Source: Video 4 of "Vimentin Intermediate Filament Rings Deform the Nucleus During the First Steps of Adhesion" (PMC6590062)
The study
The authors examine how the vimentin intermediate filament network is arranged while cultured human cells attach to and spread on a surface, using live and fixed fluorescence imaging.

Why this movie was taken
Cells round up and partly detach to divide, and the daughter cells then spread again, so division offers a natural case of re-spreading. The cells are most likely hTERT-RPE1 (human retinal pigmented epithelium), genome-edited to express mEmerald-vimentin and mTagRFP-tubulin; the line is not stated for this movie, and the study also used human foreskin fibroblasts with mEmerald-vimentin. No drug treatment is mentioned. Green is vimentin, blue is the nucleus; tubulin does not appear to be shown. Single panel, fluorescence time-lapse; the microscope type is not stated. The printed clock gives time relative to mitosis, from -80 to 700 min over 40 frames (about 20 min per frame if evenly spaced). Scale bar 20 µm. Several cells are in view, and the dividing cell is not marked in the first frame.

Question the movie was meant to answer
How are vimentin and the nucleus arranged before, during and after division, and do the two daughter cells look alike or different?

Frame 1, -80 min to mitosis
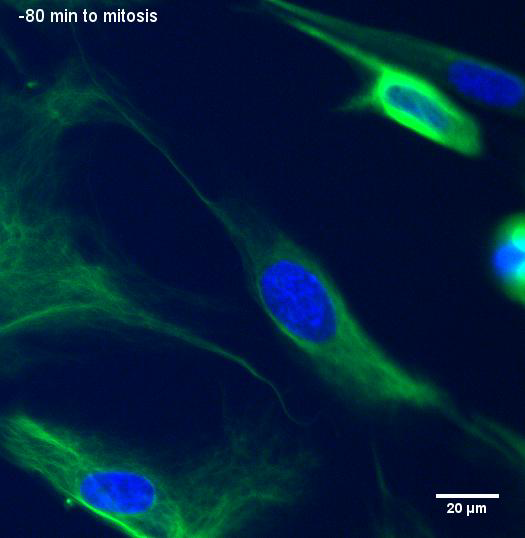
Vimentin forms a network of flexible intermediate filaments that typically cages the nucleus and extends outward along microtubules, linking the nucleus mechanically to the cytoplasm and adhesions. At mitotic entry, cells generally round up on a contracting actomyosin cortex and loosen most adhesions, while kinases such as CDK1 and Plk1 phosphorylate vimentin and reorganise its network; how far it disassembles varies by cell type. Each daughter must then re-adhere, spread and rebuild its network around a new nucleus, so division tests whether vimentin organisation follows spreading and whether sisters do this alike.

Most cells here are in interphase, with smooth, oval nuclei and attached, elongated bodies. The central cell keeps vimentin close around its nucleus and sends it into two long, opposite processes. Its large nucleus has grainy chromatin, which would suit a cell nearing prophase but does not prove it; it is a plausible candidate to divide. Well-spread neighbours hold fine, open filament meshes, whereas a narrow, compact cell packs vimentin into a dense perinuclear cage, probably brighter partly because the cell is thicker. A rounded cell at the field's edge, with intense vimentin and lobed nuclear signal, could be dividing, newly divided or dying.

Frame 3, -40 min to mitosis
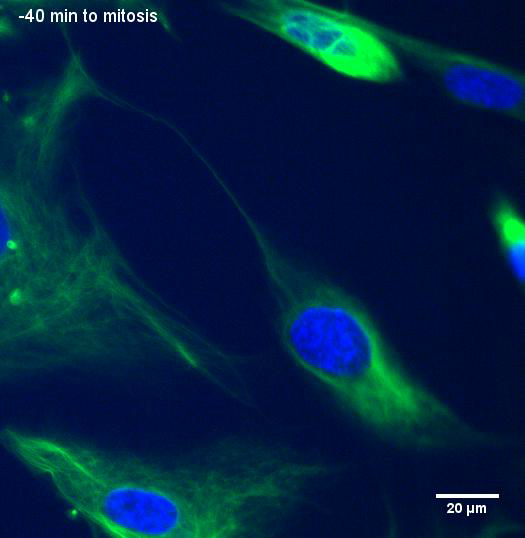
The central cell is shortening before division while its vimentin network stays filamentous. Over 40 minutes its nucleus moved about 15 µm away from the thin, stretched trailing process and became rounder, while the opposite process shortened and faded. Vimentin still cages the nucleus and has gathered into denser bundles beside it and ahead of it. Retraction of the processes probably draws filaments inward. The intact nuclear outline argues against nuclear envelope breakdown, and ordinary migration could also explain the shift.

The rounded edge cell is now better read as a dividing pair. It resolved into two bodies with facing nuclei and vimentin massed at opposite outer ends, and the daughter still in view is already tapering, probably starting to re-spread.

The compact cell migrated roughly 1 µm/min, leaving most of its vimentin behind the nucleus. Vimentin cables now cross its nuclear signal, perhaps pressing into grooves or simply passing over it.

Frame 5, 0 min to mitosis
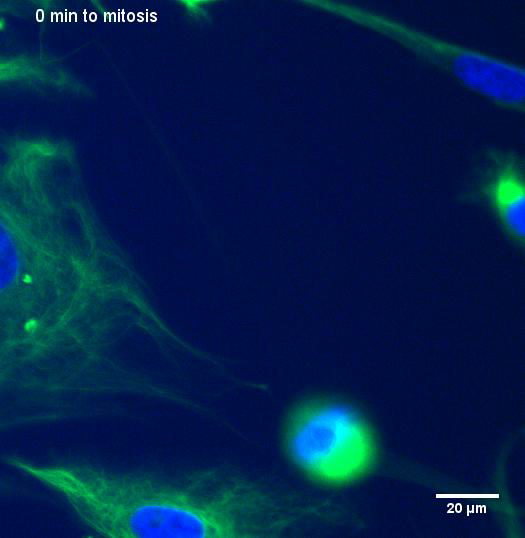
The central cell has entered mitosis, confirming the earlier candidate. It first narrowed into a spindle shape still anchored at both ends, while its nucleus shrank and became irregular as chromatin condensed. Within the next 20 minutes it pulled into a ball under 30 µm wide, some 30 µm from its earlier nuclear position, on the side of the former broad process. Cortical actomyosin contraction and loosened adhesions probably drive this; a faint vimentin-containing tail, and a barely visible fibre along the path of the former thin process, suggest some attachment remains. The chromatin is now one compact, elongated mass, which suits late prometaphase or metaphase, though its signal is too saturated to show finer structure.

Vimentin did not spread evenly: it gathered on the side of the former broad process and now forms a dense cap beside the chromosomes, leaving a dimmer vimentin pocket over them. The cap could seed unequal inheritance, depending on the division plane. In other cells mitotic vimentin either stays filamentous or disassembles, depending on cell type (PMC6744490); thickness and blur hide which applies here.

The edge daughter is re-spreading, sending fine vimentin strands outward from a juxtanuclear mass, so its network seems to expand from an inherited store.

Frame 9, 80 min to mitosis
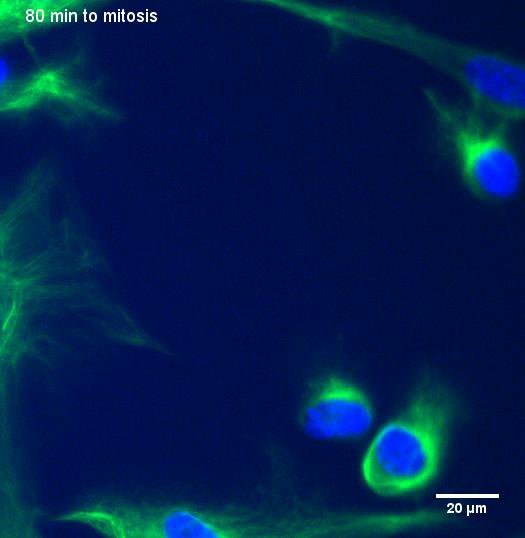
The cell has completed chromosome segregation and produced two daughters that are re-spreading with different vimentin arrangements. Within 20 minutes of the compact-chromatin stage, two rounded daughters lay side by side, separated roughly across the long axis of that chromatin mass, as expected if it was a metaphase plate. The one formed on the side of the mitotic cap carries much more vimentin signal, about 2.6 times its sister's by 80 minutes, supporting unequal inheritance, although cell thickness, focus and saturation limit the comparison.

By 40 minutes, the vimentin-poor sister had turned its diffuse haze into a crescent along one side of the nucleus, probably more by gathering or reassembling existing protein than by new synthesis. It still has that one-sided cap, leaving the other side of its nucleus, which is lobed, largely uncaged. Its sister surrounds a rounder nucleus with a nearly complete cage and now extends a plume of vimentin outward.

Both nuclei grew by roughly half in area as the cells flattened, the capped one lengthening from about 14 to 21 µm while its width barely changed; chromatin decondensation and nuclear flattening would explain this. The older edge daughter, now moving with its vimentin ahead of the nucleus, has opened its dense mass into a fan of strands.

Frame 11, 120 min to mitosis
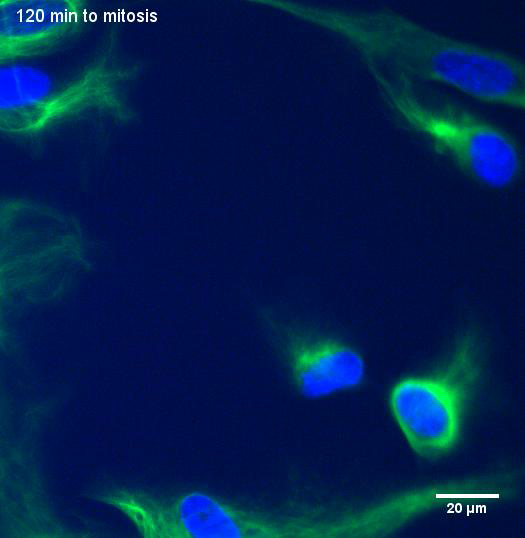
The two daughters are shifting from re-spreading to polarised movement and separating, while their different vimentin arrangements persist. Both nuclei advance about 15 µm in 40 minutes (near 0.35 µm/min) into the same open area, and their centres move from roughly 22 to 31 µm apart. Each cell sends vimentin out on its advancing side in diverging directions: a faint wisp from the capped daughter, and a plume narrowing into a tapered extension from the caged one. Filaments probably extend along microtubules as these protrusions form, but neither label shows the cell edge.

The capped sister's crescent loosens and broadens and seems to reach partly over the nucleus, yet the far side remains uncaged. Its sister keeps a dense, near-complete cage, so the asymmetry is not just a brief state after division; unequal inheritance remains plausible.

The older edge daughter, about three hours past its own division, also has a one-sided network: vimentin borders well under half of its nucleus and has been drawn into a strand and dense knot. Two of the three recent daughters in view therefore cap rather than cage the nucleus, so one-sidedness is not peculiar to this pair and may be common after division.

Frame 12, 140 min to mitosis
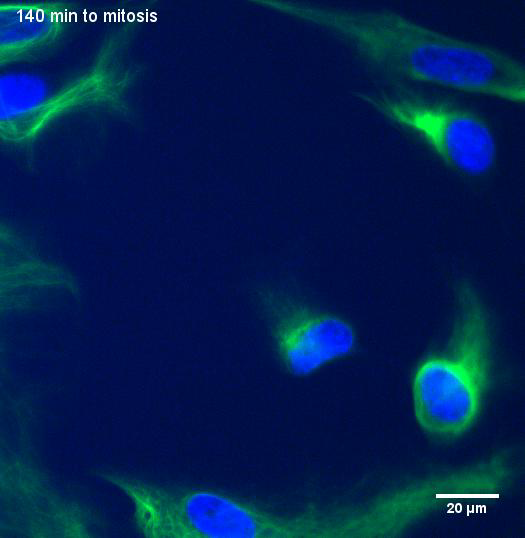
The daughters are separating faster, each moving with its vimentin extension roughly on the advancing side. Each nucleus travels about 9 µm in 20 minutes (near 0.45 µm/min) on diverging paths, widening the gap from roughly 31 to 43 µm. This looks like independent migration by two re-attached cells, although the adhesions and actin that would drive it are unlabelled.

The caged daughter lengthens and broadens its extension, while its cage stays closed but looks thinner and looser behind the nucleus. It is probably feeding perinuclear filaments outward along microtubules, though flattening would also dim the cage. The capped sister keeps its network on one side: vimentin fans out ahead and seems to lie over the middle of the nucleus. The nucleus is now bean-shaped, but its hollow faces away from the cap, so simple indentation by the cap is unlikely.

In the older edge daughter, the nucleus moves about 9 µm toward its vimentin knot as the strand beyond shortens, so one-sided vimentin also leads the nucleus there.

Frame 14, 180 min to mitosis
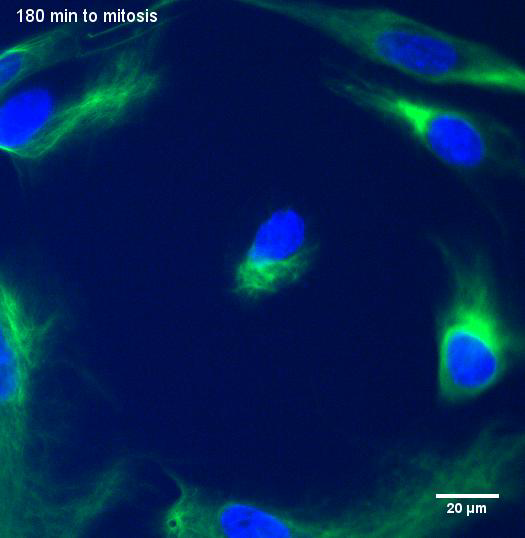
The vimentin-poor daughter now moves much faster than its sister, and its nucleus has overtaken its vimentin cap. The nucleus travelled about 22 µm in the first 20 minutes, while the fan ahead shortened and gathered over its side. In the next 20 it moved another 17 µm, but the vimentin mass barely advanced, ending as a filamentous mesh behind the nucleus. The nucleus was probably pushed or pulled past the network by actomyosin or microtubule motors; a one-sided, open cage may have let it slip through. Its bean shape has relaxed to an oval that tapers toward the cap. The earlier pattern of vimentin leading the nucleus was therefore temporary in this cell.

The caged sister advances only about 0.3–0.4 µm/min, widening the gap between nuclei from about 43 to 73 µm. Its vimentin becomes denser ahead of the nucleus and thins behind, so its cage is polarising too, yet it still borders most of the nucleus. More vimentin might restrain movement, but adhesion or protrusion could equally explain the speed difference.

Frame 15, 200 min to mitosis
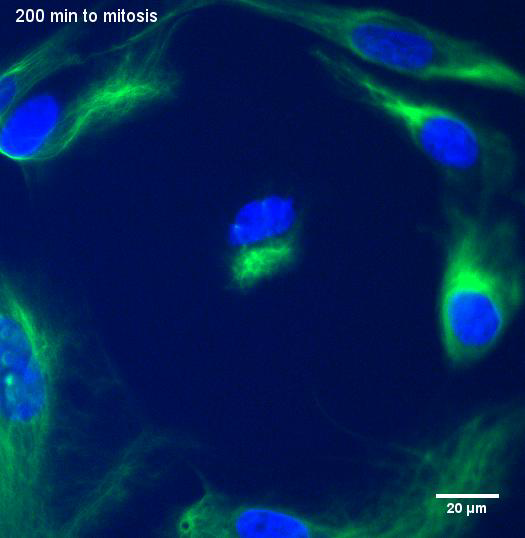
The daughters have traded speeds: the vimentin-poor cell's nucleus slows to about 7 µm in 20 minutes, while its caged sister's advances about 13 µm, leaving the gap between nuclei near 74 µm. The poor cell's burst was therefore temporary, which weakens the idea that a larger vimentin network simply restrains movement.

In the poor cell, vimentin now follows the nucleus almost step for step instead of being left behind. Its mesh has compacted just behind the nucleus, probably dragged or drawn in as the rear contracts, and thin vimentin strands now run from it across the nucleus, the two clearest ending in bright nodes. The nucleus has turned its long axis parallel to the mass and become lobed, with creases along these strands. They are probably loops of vimentin hooked over or around the nucleus and pressing into it; in another movie of this study, similar loops run from a juxtanuclear mass into the cleft of a constricted nucleus. Intrinsic folding that filaments merely settle into remains possible.

The caged nucleus stays smooth and bordered by vimentin. Its dense forward mass advances with it as the rear tapers, so cage and nucleus seem to travel as one unit.

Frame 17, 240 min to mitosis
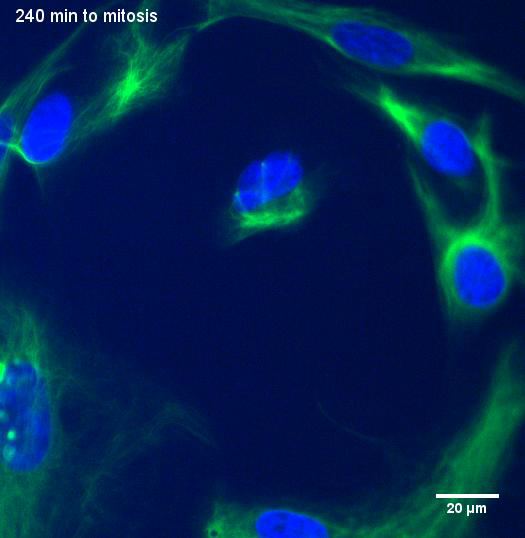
The caged daughter is opening its forward vimentin mass into two arms as it meets the older edge daughter. The arms curve along opposite sides of that cell's nucleus, probably as protrusions split around an obstacle, although the outer arm could partly belong to the other cell. Its own nucleus advances about 10 µm, then only 3 µm in the next 20 minutes. Contact inhibition or simple blockage could explain this slowing. Vimentin stays thickest on the leading side and still borders most of the nucleus.

The vimentin-poor sister moves roughly parallel, about 6 then 8 µm, so the gap stays near 74 µm. Its trailing band first tightens, then bows away from the nucleus and sends a fine mesh up toward one flank. The strands across its nucleus persist and strengthen: a bright central one spans the nucleus to a node at the far edge, a second loops around one end, and a fainter one rises on the other side. The creases and notches follow these strands, so focus alone is an unlikely cause. In breast cancer cells vimentin likewise collects at nuclear concavities, and removing it smooths the nucleus (PMC11647624); whether these strands made the grooves is not shown here.

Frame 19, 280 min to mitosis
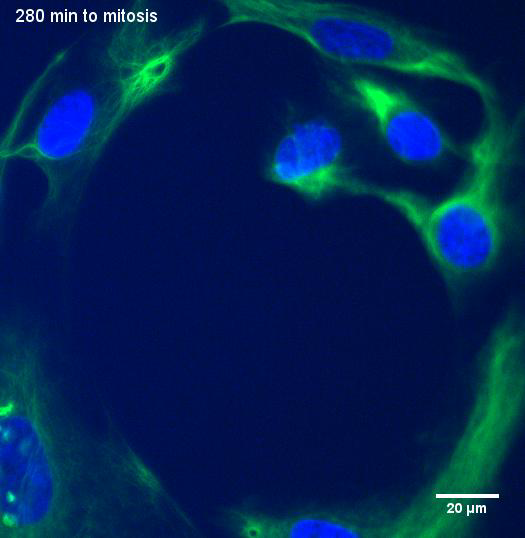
The sisters reverse their separation and reach toward each other, ending joined by a thin vimentin track. The poor cell's nucleus turns toward its sister, advancing about 10 then 7 µm, while the caged one moves about 7 µm per 20 minutes, so the gap shrinks from about 74 to 57 µm. The poor cell first condenses its band into a compact loop and points a faint wisp at its sister; the caged cell then bends its nearer arm to meet it. These are probably two processes touching or overlapping, since vimentin does not mark cell edges and no link was visible earlier.

As the older edge daughter moves about 12 µm toward the poor cell, both arms stay with the caged daughter, so the outer one was probably mostly its own.

The poor nucleus develops a serrated edge opposite its vimentin mass, where the strands crossing it end; by 280 minutes two of these strands join as an arch over one lobe. This suits a nucleus snagged and indented by vimentin loops as it moves ahead of the mass they come from. Its sister's caged nucleus carries no such strands and stays smooth, but this does not show that the cage protects shape.

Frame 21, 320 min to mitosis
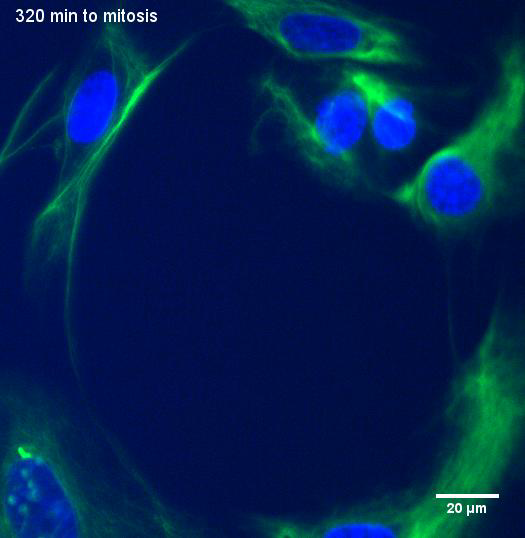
The sisters' link proved short-lived: by 300 min the vimentin track between them had broken. The caged daughter's near arm pulled back to a short spur, while its outer arm broadened away from the older edge daughter. Its far end separated from the upper neighbour's process, so the earlier arc was shared there. The nuclei still drew closer, from about 57 to 44 and then 41 µm, so each cell's own motility probably drives the approach rather than a vimentin tether.

The poor daughter's nucleus turned toward the older edge daughter and halved the distance to its nucleus (about 34 to 17 µm). Its vimentin relaxed from a compact mass into a loose mesh on the opposite flank, again trailing the nucleus, and fewer strands still cross the nucleus.

The older edge daughter's nucleus, smooth before, developed a notch where a bright vimentin band runs across it from the dense knot. Creasing is therefore not unique to the poor daughter. Both creased nuclei have one-sided vimentin that sends strands over them, and the caged one has neither strands nor creases. That points to bands pressing on the nucleus, although the crowding of these two cells or intrinsic folding could also contribute.

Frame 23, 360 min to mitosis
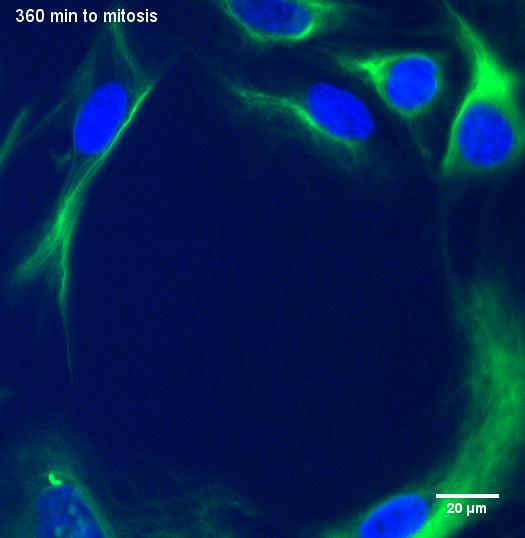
The crowded cells are dispersing, and the vimentin-poor daughter's nucleus smooths and elongates although its vimentin is still one-sided. That weakens the idea that lacking a full cage is enough to crease a nucleus. The strands that crossed this nucleus are gone by 340 minutes, and it is already smooth then, while the older edge daughter's nucleus is still only about 18 µm away. Release of the vimentin loops therefore fits better than relief from crowding, though which came first is not resolved. Its nucleus moved about 3 µm, then barely advanced while turning and lengthening to roughly 24 µm. Its loose mesh drew into a cable along one flank, continuing into a process, so aligned tension is probably stretching nucleus and network together.

The older edge daughter first shows several strands over its nucleus at 340 minutes; as it moves off (gap to about 25 µm), they clear and vimentin closes around the whole nuclear outline, leaving a small notch. A one-sided daughter can therefore become caged within 40 minutes, some seven hours after its own division.

The caged sister travelled about 12, then 8 µm along its outer arm, where vimentin condensed into a bright leading mass; its abandoned near arm became a tapered rear flank. The sisters are separating again, from about 41 to 46 µm.

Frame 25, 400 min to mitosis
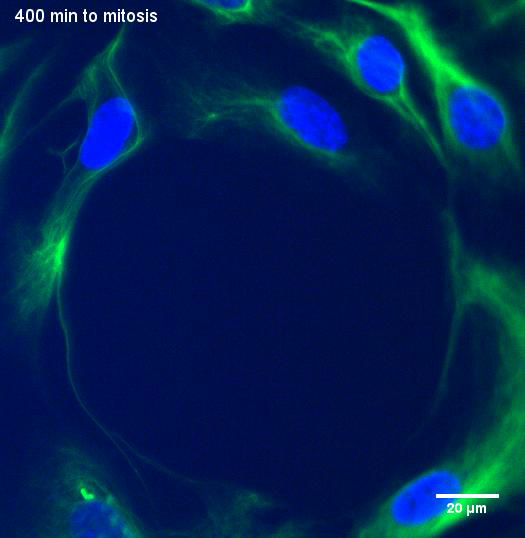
The vimentin-poor daughter now moves toward its vimentin process, so its network leads the nucleus again, having trailed it in earlier intervals. By 380 min the process reached toward the neighbouring cell across the gap, where the two networks overlapped; by 400 min it had opened into a fine fan and the neighbour's cable had bowed back around the trailing end of its own nucleus. This was probably a brief contact that released, though the cell edges are unlabelled. The daughter's nucleus moved about 3 then 6 µm and stayed smooth, with vimentin still along only one flank and a thinner cable, perhaps redistributed forward.

Its caged sister advances about 1.5 then 5 µm. Its forward mass narrows into a thick strand while the rear of the cage fades, as if filaments were drawn into the leading process, and a vimentin band now lies across its nucleus. The sisters' nuclei separate from 46 to 52 µm.

The older edge daughter loosens its knot and builds trailing bundles, becoming bipolar as it moves off and its nucleus elongates. Vimentin still borders most of that nucleus and strands again cross it without visible creasing, so strands over a nucleus do not always deform it.

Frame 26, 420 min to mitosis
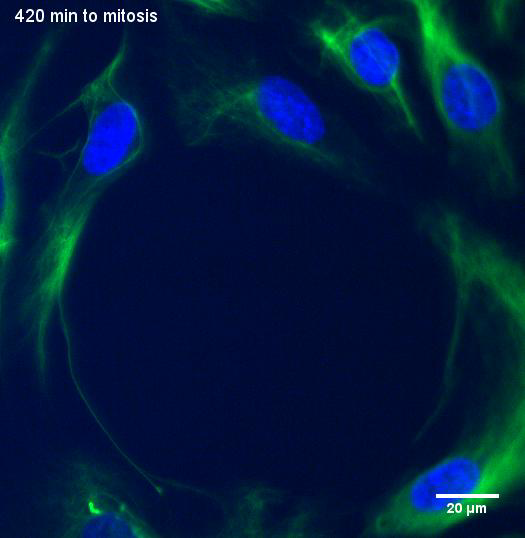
The vimentin-poor daughter keeps migrating toward its leading network, and its nucleus is moving into the fan. The nucleus advances about 8 µm while the fan's front gains little; the fan loses its bright node and spreads into a looser mesh, probably as a protrusion flattens and filaments redistribute. The whole image dims by about a quarter here, so dimming alone does not mean vimentin is lost. A faint bundle now trails behind the nucleus, so the network is becoming bipolar, yet still lines only one flank.

The caged sister moves about 7 µm along its leading strand, on a diverging path that widens the nuclear gap from 52 to 57 µm. The band across its oval nucleus, now a pale lengthwise line, is vimentin rather than a gap in the chromatin, and the nuclear outline stays smooth. It may be a filament bundle from the cage draped over the nucleus or lying in a shallow groove.

The older edge daughter's rear bundles merge into a shorter strand whose tip withdraws about 11 µm, while its front vimentin re-condenses and two thin strands cross its nucleus. Its nucleus moves only about 3 µm, so tail retraction outpaces it, probably driven by actomyosin contraction after rear adhesions release.

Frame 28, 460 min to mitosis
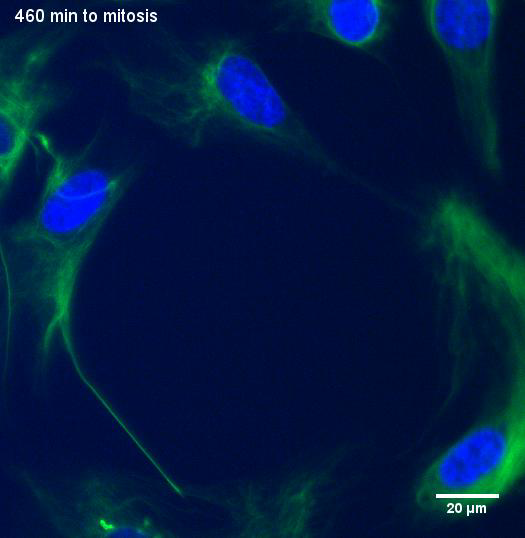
Both daughters are migrating apart with polarised networks, though vimentin still surrounds their nuclei to different extents. The vimentin-poor nucleus keeps a steady pace, about 7 µm per 20 minutes. Its fan reaches farther ahead while vimentin gathers into a dense arc at the nucleus's leading end, leaving the rear, outer flank largely bare. Behind it, vimentin thins into a long, faint tail, probably a stretched rear still attached.

The caged sister speeds up to about 14, then 11 µm, and the nuclear gap widens from 57 to roughly 71 µm. Its rear vimentin draws into a tapered tail, and the band over its nucleus fades to faint lengthwise lines. The older edge daughter's rear strand collapses into a rim that again encloses its nucleus, as expected from tail retraction.

In the neighbour across the gap, the vimentin band that had bowed around the trailing end of the nucleus sweeps forward and now arcs across its face. As this nucleus advances about 11 µm per 20 minutes, the band moves faster and gains on it, so the nucleus is not simply leaving the band behind. Probably the filaments are drawn toward the leading process, where this cell's vimentin is densest. The nucleus keeps a smooth oval outline as the band slides over it.

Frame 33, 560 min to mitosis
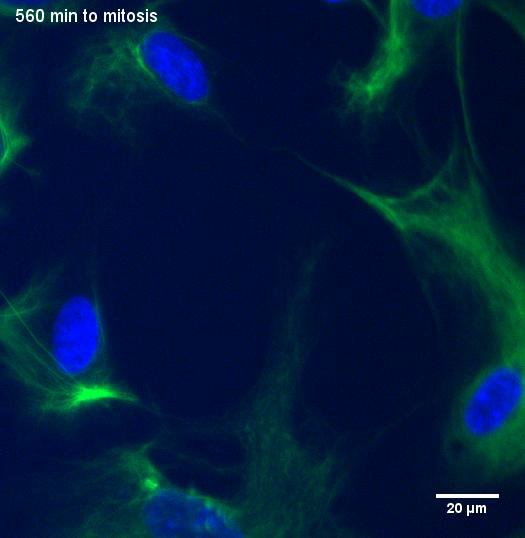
The vimentin-poor daughter keeps migrating but slows from about 6.5 to 4.5 µm per 20 minutes, its network still one-sided. Vimentin keeps a dense arc at the leading end of the smooth nucleus, and the fan ahead broadens into curved, looped strands, probably as the front spreads more than it advances. The tail thins towards the process of a large neighbour, whose vimentin gathers into a point facing it. The far part of the tail described earlier may therefore be partly that neighbour's.

The caged sister's nucleus mostly leaves view, so its cage cannot be compared; it then shifts back along the field's edge, probably reversing. Its tail narrows to a cable whose tip barely moves, suggesting an anchored rear, while a broad vimentin process, probably its own new front, spreads back into the open area.

In the neighbour across the gap, the nucleus travels about 42 µm, slowing from 13 to 7 µm per 20 minutes. The sliding vimentin band continues toward the leading end, gaining roughly another 10 µm on the nucleus by 500 min, and fades out by 540 min. The nucleus keeps its length and smooth outline, so the band passed without a lasting crease. Vimentin condenses into a dense wedge ahead of this nucleus as the thin leading strand shortens, probably drawn inward by contraction.

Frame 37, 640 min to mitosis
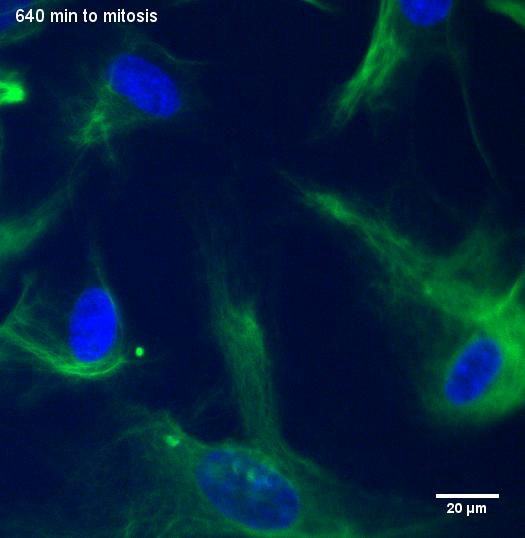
The vimentin-poor daughter is pausing and reorienting: its nucleus creeps about 3–4 µm per 20 minutes while rotating, and the looped fan draws in to a compact mesh beside it. The front has probably retracted, pulling filaments inward. Its network remains mostly one-sided around a smooth nucleus. The large neighbour's point withdraws roughly 20 µm after 580 min, leaving a gap; this supports assigning it the far part of the "tail".

The nucleus that is probably the caged sister's stays largely out of view. Vimentin beside it straightens into parallel bundles, suggesting tension, but its visible border shows only faint signal, so a closed cage cannot be assumed to persist.

The neighbour across the gap stops advancing and drifts back about 2 µm per 20 minutes. Its dense wedge opens into an arc cupping the nucleus as its tip withdraws. A bright vimentin dot appears near that tip by 600 min, rounds up and moves about 9 µm, so it is unlikely to be a substrate-bound remnant; it may be an aggregate or a detached fragment.

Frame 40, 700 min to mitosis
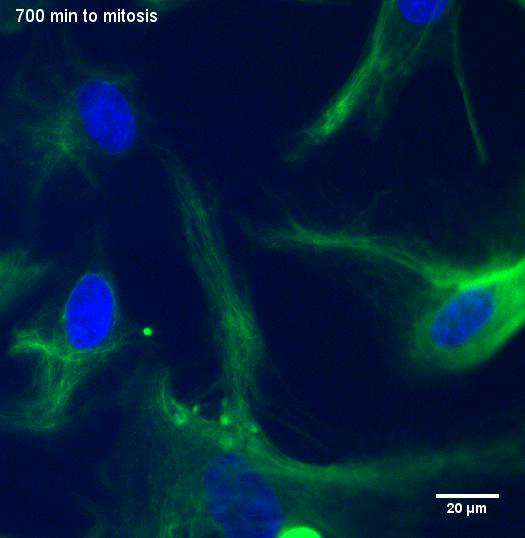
The vimentin-poor daughter resumes migration after its pause, with its network again leading. Its nucleus moves about 5–6 µm per 20 minutes toward the mesh while turning, and the mesh opens into strands radiating from a juxtanuclear focus. Filaments are probably spreading along microtubules centred there, though tubulin is not shown. Only faint vimentin borders the opposite flank, so the network stays mostly one-sided nearly 12 hours after division. Whether its sister is still caged remains unknown: that probable nucleus barely moves at the field's edge. By 680 minutes a vimentin strand crosses its visible part, and its parallel bundles reach about 15 µm farther inward, as expected of a growing process.

The large-nucleus cell below likewise extends filaments about 20 µm toward the poor daughter after 660 min, nearly reaching its rear.

In the neighbour with the vimentin dot, the arc loosens into forked bundles while its nucleus drifts about 4 µm. The dot persists, moving about 7 µm, so aggregate or fragment remains unresolved.

